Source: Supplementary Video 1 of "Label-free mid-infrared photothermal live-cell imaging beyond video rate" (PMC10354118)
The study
The authors build a wide-field mid-infrared photothermal (MIP) microscope. A mid-infrared pulse heats molecules that absorb it, and a visible pulse reads the resulting refractive-index change as a phase change. They test it on live, unlabelled COS7 cells.

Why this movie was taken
It is a test on sub-second cell dynamics, the passage of water through the cell membrane, including through aquaporins (water channels). A COS7 cell lies in a 20-µm-thick glass capillary filled with H2O-based PBS, which is replaced with D2O-based PBS by pulling on a syringe. Excitation is at 3014 cm−1, where the signal comes from H2O. Single panel; colour is MIP phase change, from 20 mrad (dark blue) to −100 mrad (dark red); more negative means more H2O signal. Signal also depends on the mid-infrared spot profile, and each pixel sums cell and liquid through the depth. Recorded at 50 fps (20 ms per frame); printed clock 0 to 1080 ms. Whether clock zero is the moment of exchange is unsure. No scale bar.

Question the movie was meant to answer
How does the H2O signal inside and outside the cell change over time when the surrounding liquid is exchanged?

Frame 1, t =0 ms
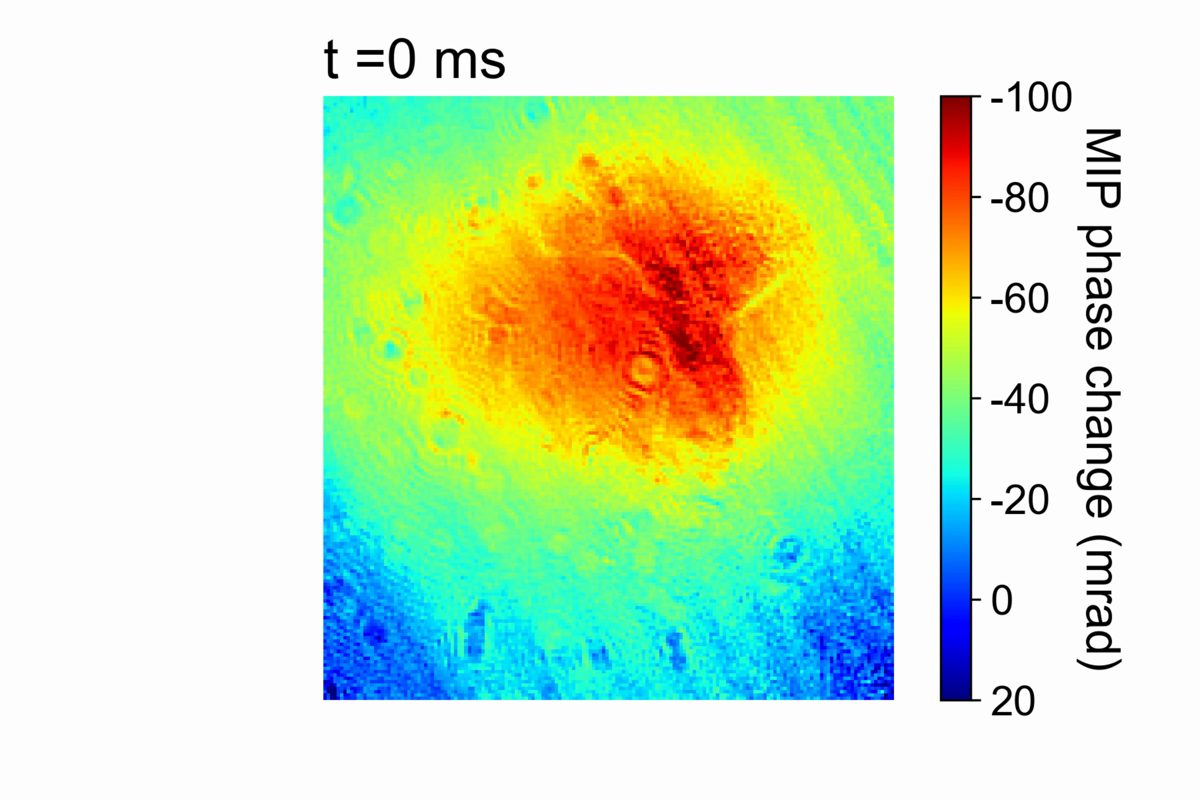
The system is a living COS7 cell, a monkey kidney-derived fibroblast-like line, bathed in saline inside a thin capillary. Its plasma membrane holds back ions and most solutes but lets water through, slowly across the lipid bilayer and faster through any aquaporins. At rest, water crosses constantly in both directions with no net flow. Replacing H2O outside with D2O makes this hidden traffic measurable: H2O leaves down its own gradient while D2O enters, so the cell need not change much in volume. The readout is heating of H2O, which lowers its refractive index. The test is whether H2O inside falls later than H2O outside, as expected if the membrane slows exchange.

At clock zero both cell and bath are rich in H2O. Faint lines trace the cell's upper lobe, pointed left end and lower limb, and its thick parts read roughly −70 to −90 mrad. Liquid along its concave left side reads almost as strongly, about −75 to −80, so the strong patch runs past the cell edge and mostly follows the infrared spot, as does the fade toward the lower corners. Only the notched right flank has an abrupt step, about 20 mrad. Cytoplasm contains less water per volume than saline, so an all-H2O bath should not leave the cell richer. Some D2O on that side, bending of the infrared beam at the cell edge, or heat-responsive protein and lipid could contribute; one frame cannot settle it.

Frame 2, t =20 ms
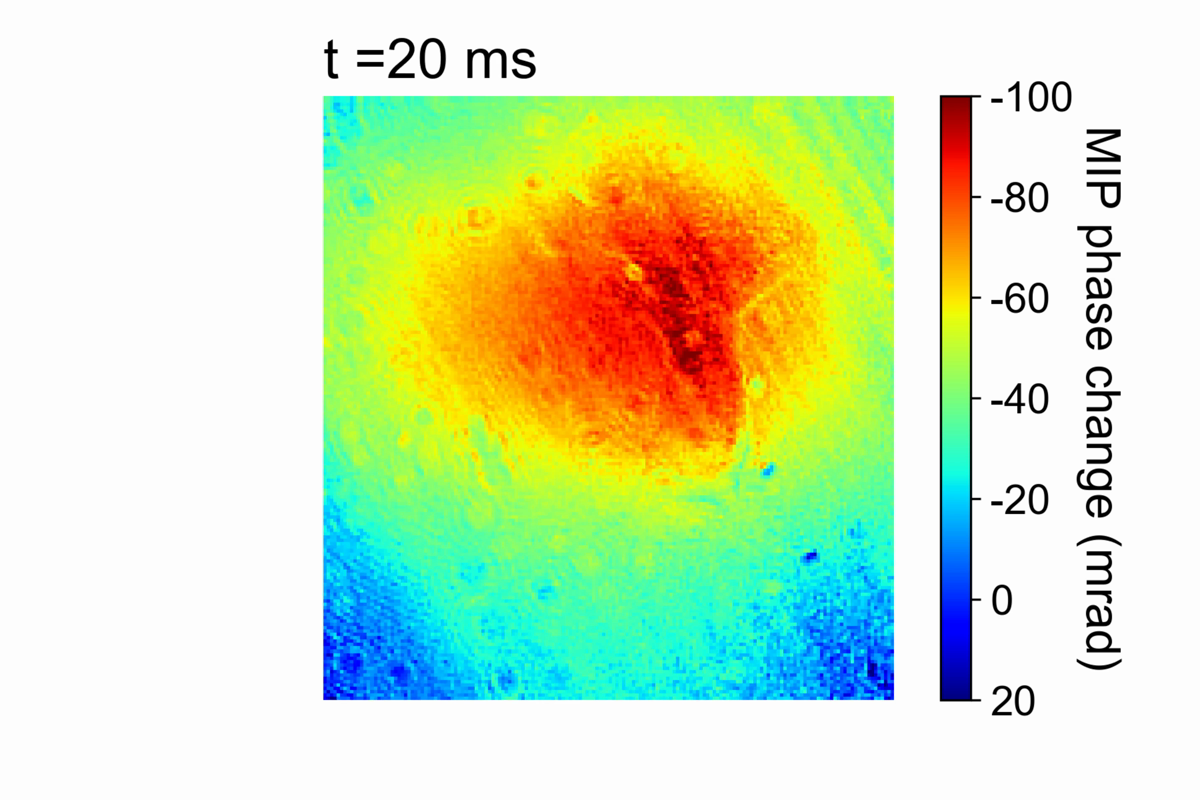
The cell keeps its H2O over these 20 ms, with no measurable net loss. Cell and liquid alike read 2-4 mrad more negative, and the step along the notched flank stays near 20 mrad. A shift this even across cell and bath is probably a small fluctuation in the measurement, not water moving into or out of the cell. Small ring-like specks outside and over the cell appear in new places while the cell outline stays put, so the liquid is probably already flowing past an attached cell.

Flow alone does not show that D2O has arrived. Free water diffuses roughly 10 µm in 20 ms, half the capillary depth, so a strong D2O front at the cell should soon lower the outside signal. The steady bath gives no support to an exchange already under way, and membrane permeability cannot yet be judged.

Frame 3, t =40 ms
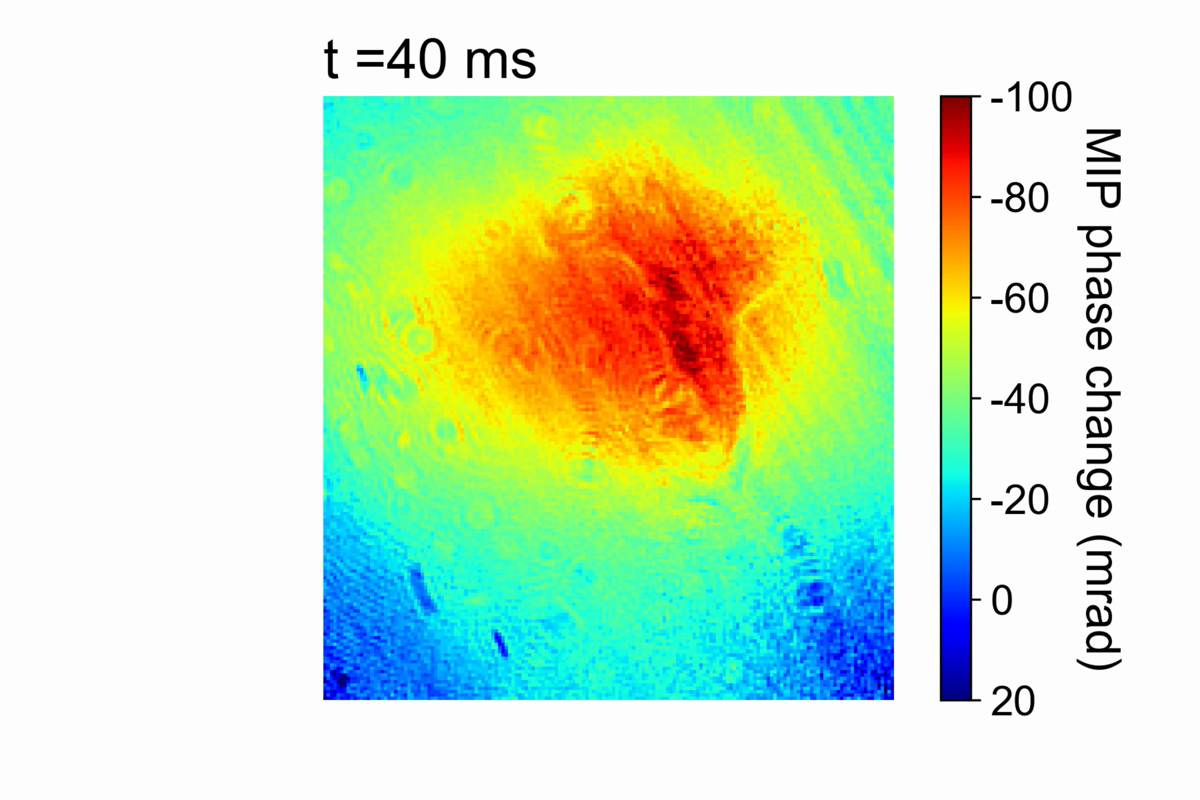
The cell and its bath have both returned to their clock-zero readings, so neither has measurably lost H2O. The thick part of the cell becomes about 3 mrad less negative and the liquid 3-5 mrad less negative, undoing the shift of the previous frame almost exactly. The step along the notched flank is still about 20 mrad. D2O arriving ahead of a membrane-delayed loss should widen the gap between cell and bath, and it has not widened beyond the frame-to-frame fluctuation.

Some specks in the liquid are now drawn into short streaks, which supports flow past the attached cell, whose outline holds. The local dip near its lower right end is a passing speck's ripple, not water loss. Liquid is therefore moving, but what moves past the cell is still H2O-based saline as far as this signal can tell.

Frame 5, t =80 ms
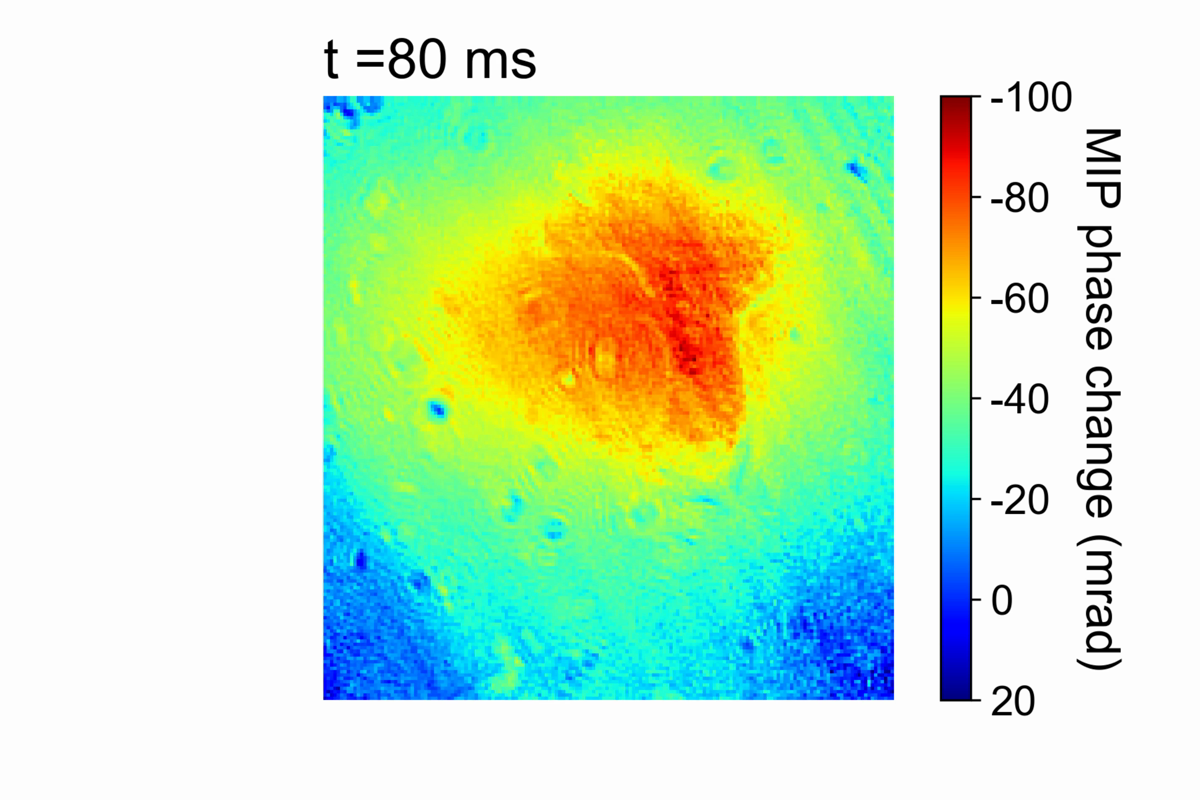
The cell shows no H2O loss that differs from its surroundings. Its core falls by about 6 mrad over 40 ms, to roughly −65 to −80, but liquid along its concave left side falls by the same amount, and dimmer liquid beyond the notched flank falls by 3-5. Cell and bath lose the same fraction, roughly 8%, whatever their starting level. A slightly weaker infrared pulse does exactly that. H2O crossing the membrane should instead lower the cell relative to liquid beside it, and D2O reaching the bath should do the reverse.

The step along the notched flank is nearly unchanged, at about 18 mrad, which points the same way. Specks continue to change places in the liquid while the cell outline keeps its position, so flow goes on past an attached cell without visible shrinkage. Lipid and aquaporin routes cannot be examined until the bath itself changes.

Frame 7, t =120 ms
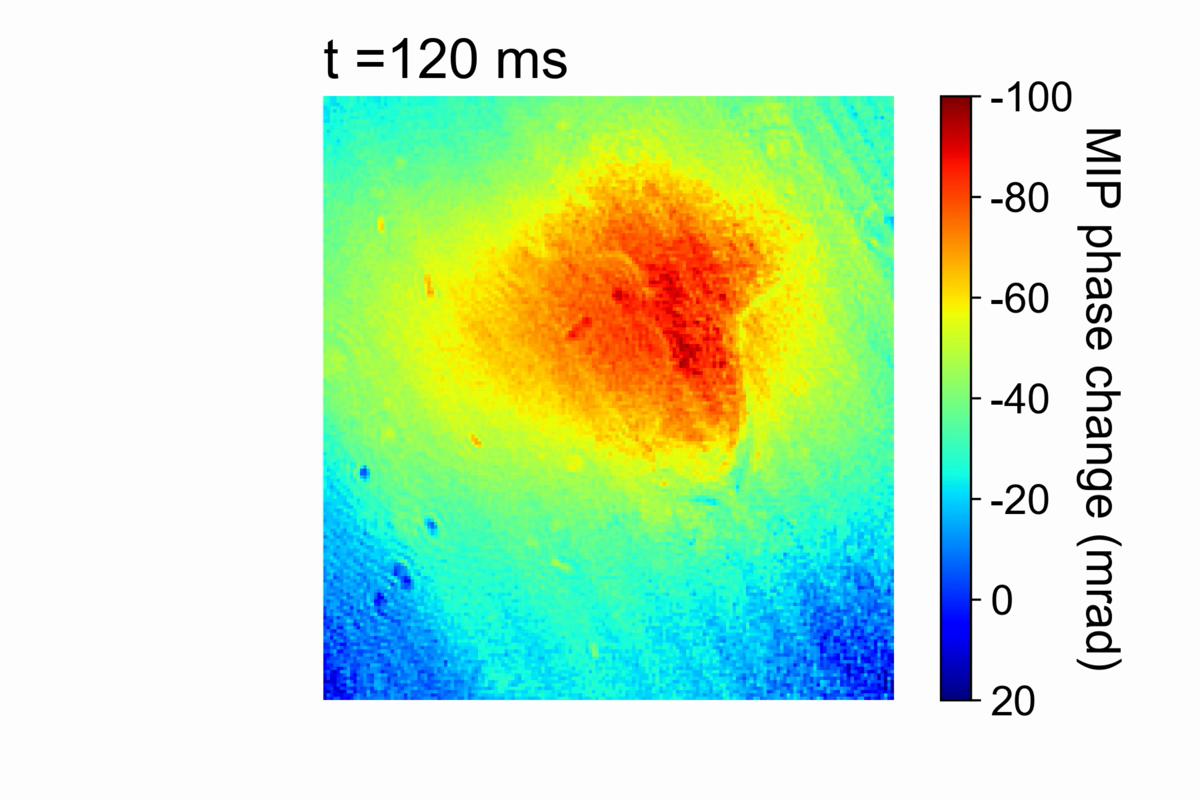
The cell is not losing H2O, and its water exchange has not visibly started. Its thick band beside the notched flank peaks near −85 to −90 mrad, and the middle of the cell is level or slightly more negative than 40 ms ago. The bath has not become steadily poorer in H2O either: liquid beside the notched flank is a few mrad more negative than at 80 ms and the rest is unchanged. Since clock zero, cell and liquid have dimmed together by about 7%, which suits a drift in excitation better than any movement of water.

Most ring-like specks have gone and a few short streaks remain, so liquid is still moving past the attached cell. A sustained D2O front is not evident, and slow membrane passage cannot be inferred from H2O retention alone.

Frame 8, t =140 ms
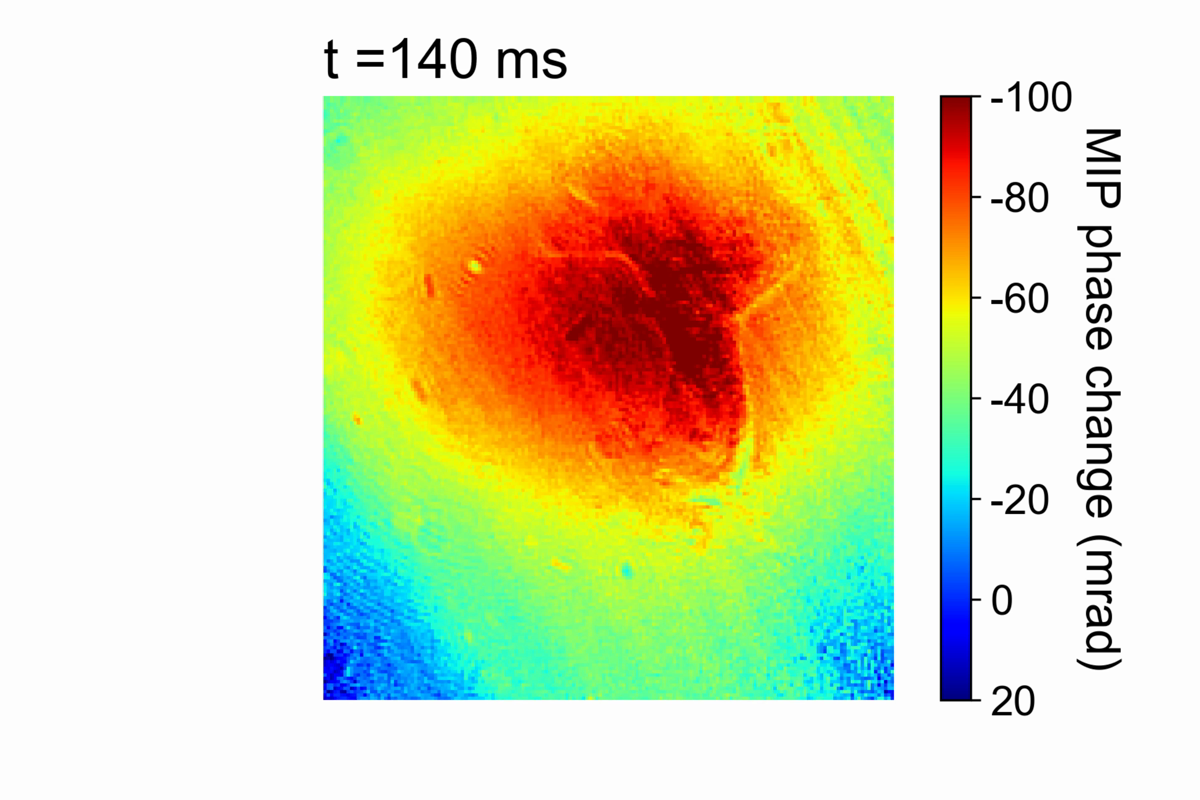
The cell and its bath both read as richer in H2O than 20 ms ago, but this is unlikely to be water entering the cell, or extra heating. Nearly the whole field becomes about 13-20 mrad more negative: the cell core goes from about −75 to −90, the liquid beyond the notched flank from about −53 to −65. Even the dim liquid far past the lower flank, which gave almost no signal before, changes by about 15; only the lower left edge stays level. A stronger infrared pulse would multiply each signal and could not add as much where there was almost none.

An added phase shift fits better. D2O has a lower refractive index than H2O, and a full swap through 20 µm of liquid would shift visible light by about 1 radian, so a 1-2% change in composition between pulse-on and pulse-off images would suffice. This may therefore be the first sign of D2O reaching the liquid, although pressure or optical drift could do the same.

The cell outline and the flank step, about 20 mrad, hold, so there is no visible swelling and no H2O loss from the cell.

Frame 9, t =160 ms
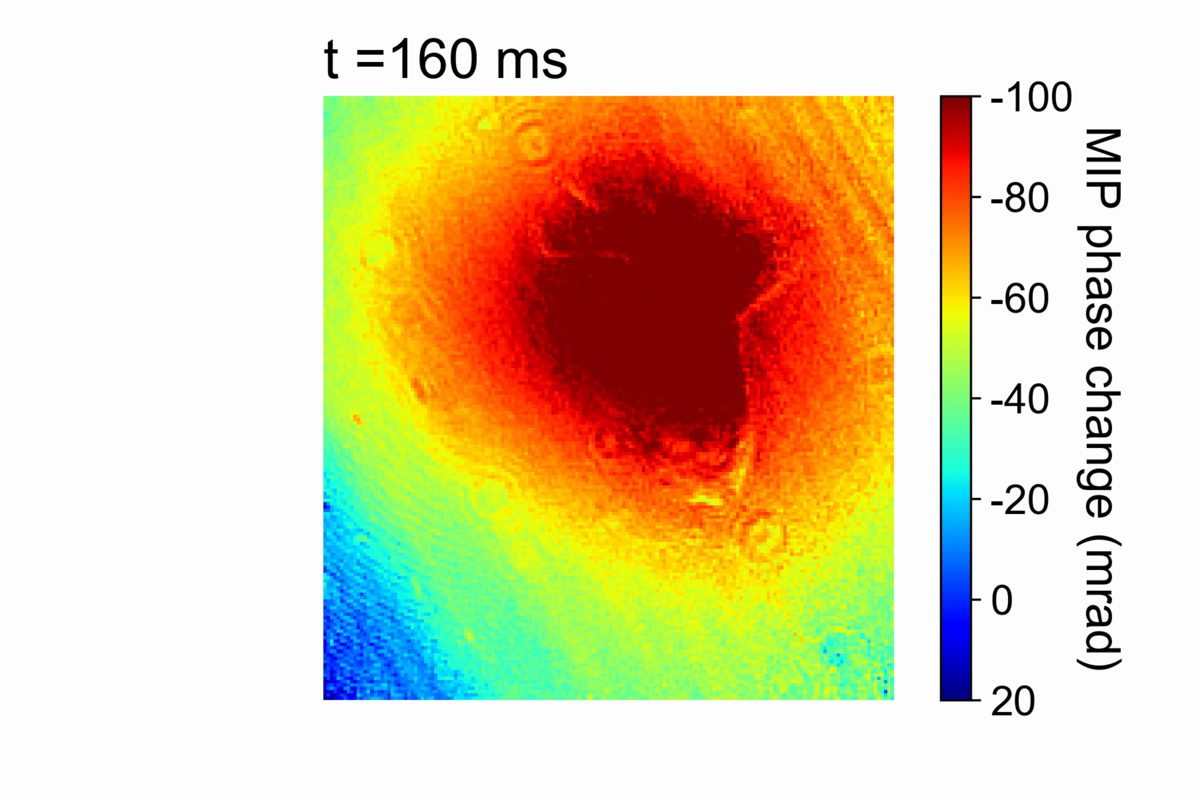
The cell still shows no loss of H2O to D2O. Its interior and the bath go further negative: most of the thick part now exceeds the −100 mrad limit, and liquid beyond the notched flank goes from about −65 to −70 mrad to about −80 to −90. D2O replacing H2O would weaken the heating signal in both. The outline holds, so the cell has not visibly swollen or come loose, while new ring-like specks show that the liquid keeps moving.

The change is lopsided, about 15-20 mrad on the flank side, where even the dimmest liquid takes part, but only a few on the left and none at the lower left edge. Heating that scales with local H2O and infrared light cannot produce that pattern. A refractive-index gradient in the moving liquid, probably from D2O arriving unevenly, is a better guess than more infrared light or H2O-rich liquid washing in. The clipped interior now hides any smaller change in cell water.

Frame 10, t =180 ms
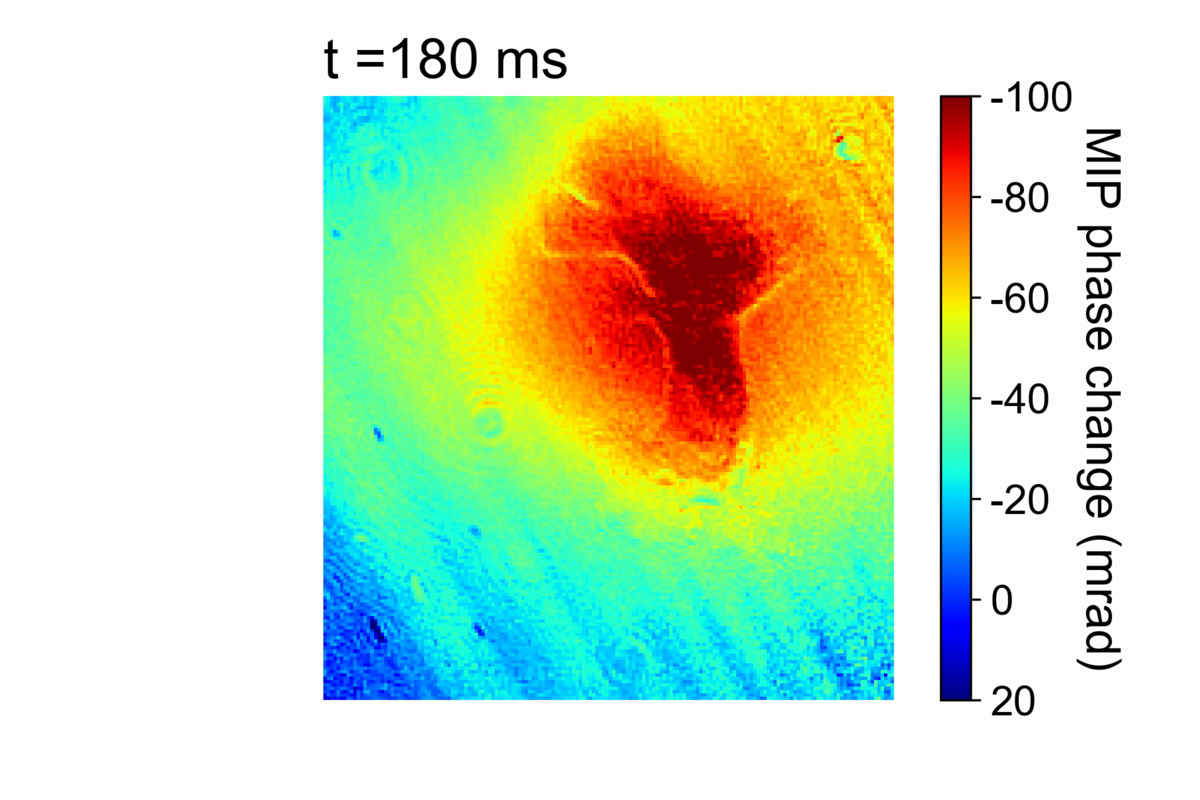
The bath is now probably losing H2O to incoming D2O while the thick part of the cell keeps its own. Liquid left of and below the cell falls by roughly 15-25 mrad in 20 ms, to about −20 to −50, below anything it showed earlier. Beyond the notched flank it falls less, to about −65 to −75. The cell's core beside that flank still reads close to −100, more negative than at 120 ms, so a simple return from the 140-160 ms surge does not explain the pattern.

The concave left edge of the lower limb now becomes a visible step, with the limb near −92 to −98 and liquid beside it near −85 and weakening further away. The upper lobe also stands out from the liquid. Cell edges that had little contrast are appearing where liquid loses signal faster than the cell, as expected if the membrane delays exchange. The uneven loss could mean D2O arrives from the left or below, but part of the surge's lopsided shift probably remains. Clipping hides any small loss from the core, so membrane delay is suggested, not yet measured.

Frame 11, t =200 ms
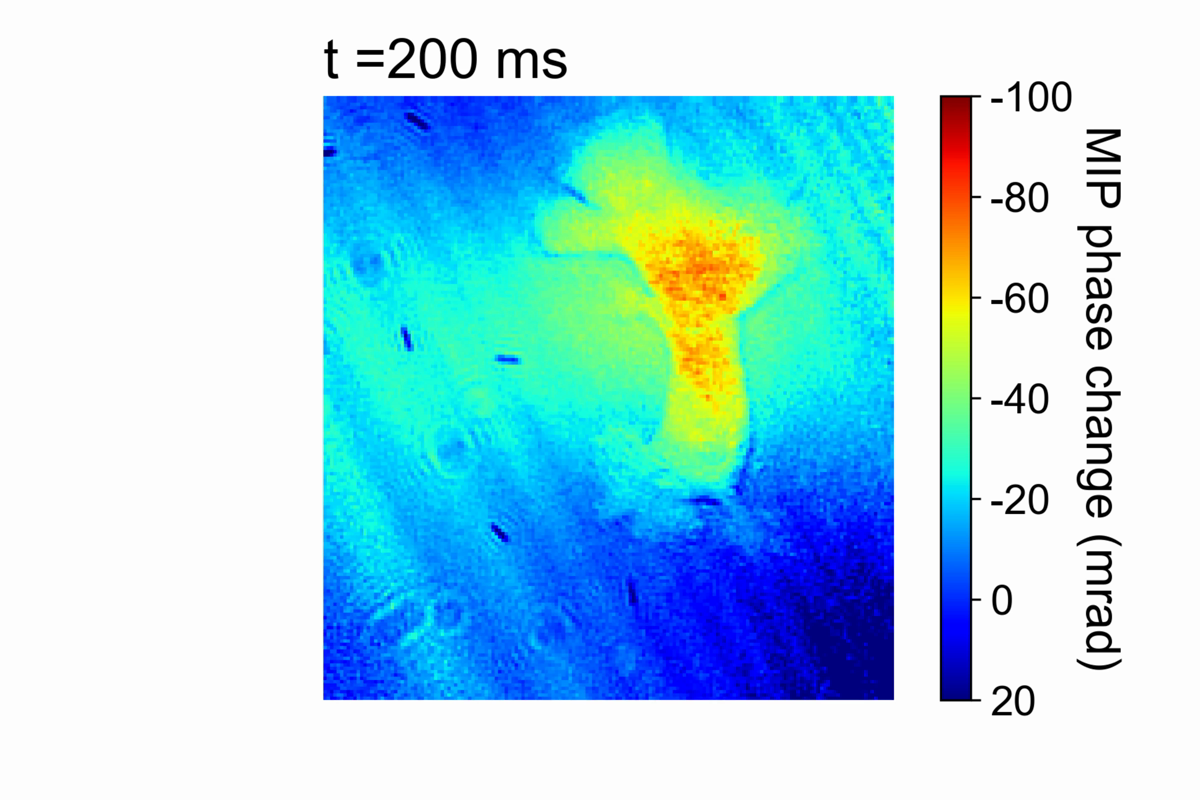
D2O-based saline is probably replacing H2O around the cell, while the cell body keeps more of its own behind the plasma membrane. The best evidence is local: the step between the lower limb and liquid on its concave left side roughly doubles to about 25 mrad, and the step at the notched flank grows to nearly 30. Both edges, the upper lobe and the lower end now stand out sharply.

The absolute fall is less informative. Liquid beyond the flank goes from about −65 to −75 mrad to about −25 to −35, the core from near −100 to about −55 to −70, and liquid below the cell to around zero or positive. Much of this is a shared shift of about 35-40 mrad, because dim liquid past the lower end swings as far and becomes clearly positive, which heated H2O cannot do. Index changes in mixing liquid could explain it. H2O loss above the cell also lowers the core, so efflux is not measurable.

Weaker excitation would shrink contrast, yet contrast rises, supporting membrane-delayed exchange. Ragged patches now visible beyond the lower end are probably thin lamella still holding H2O.

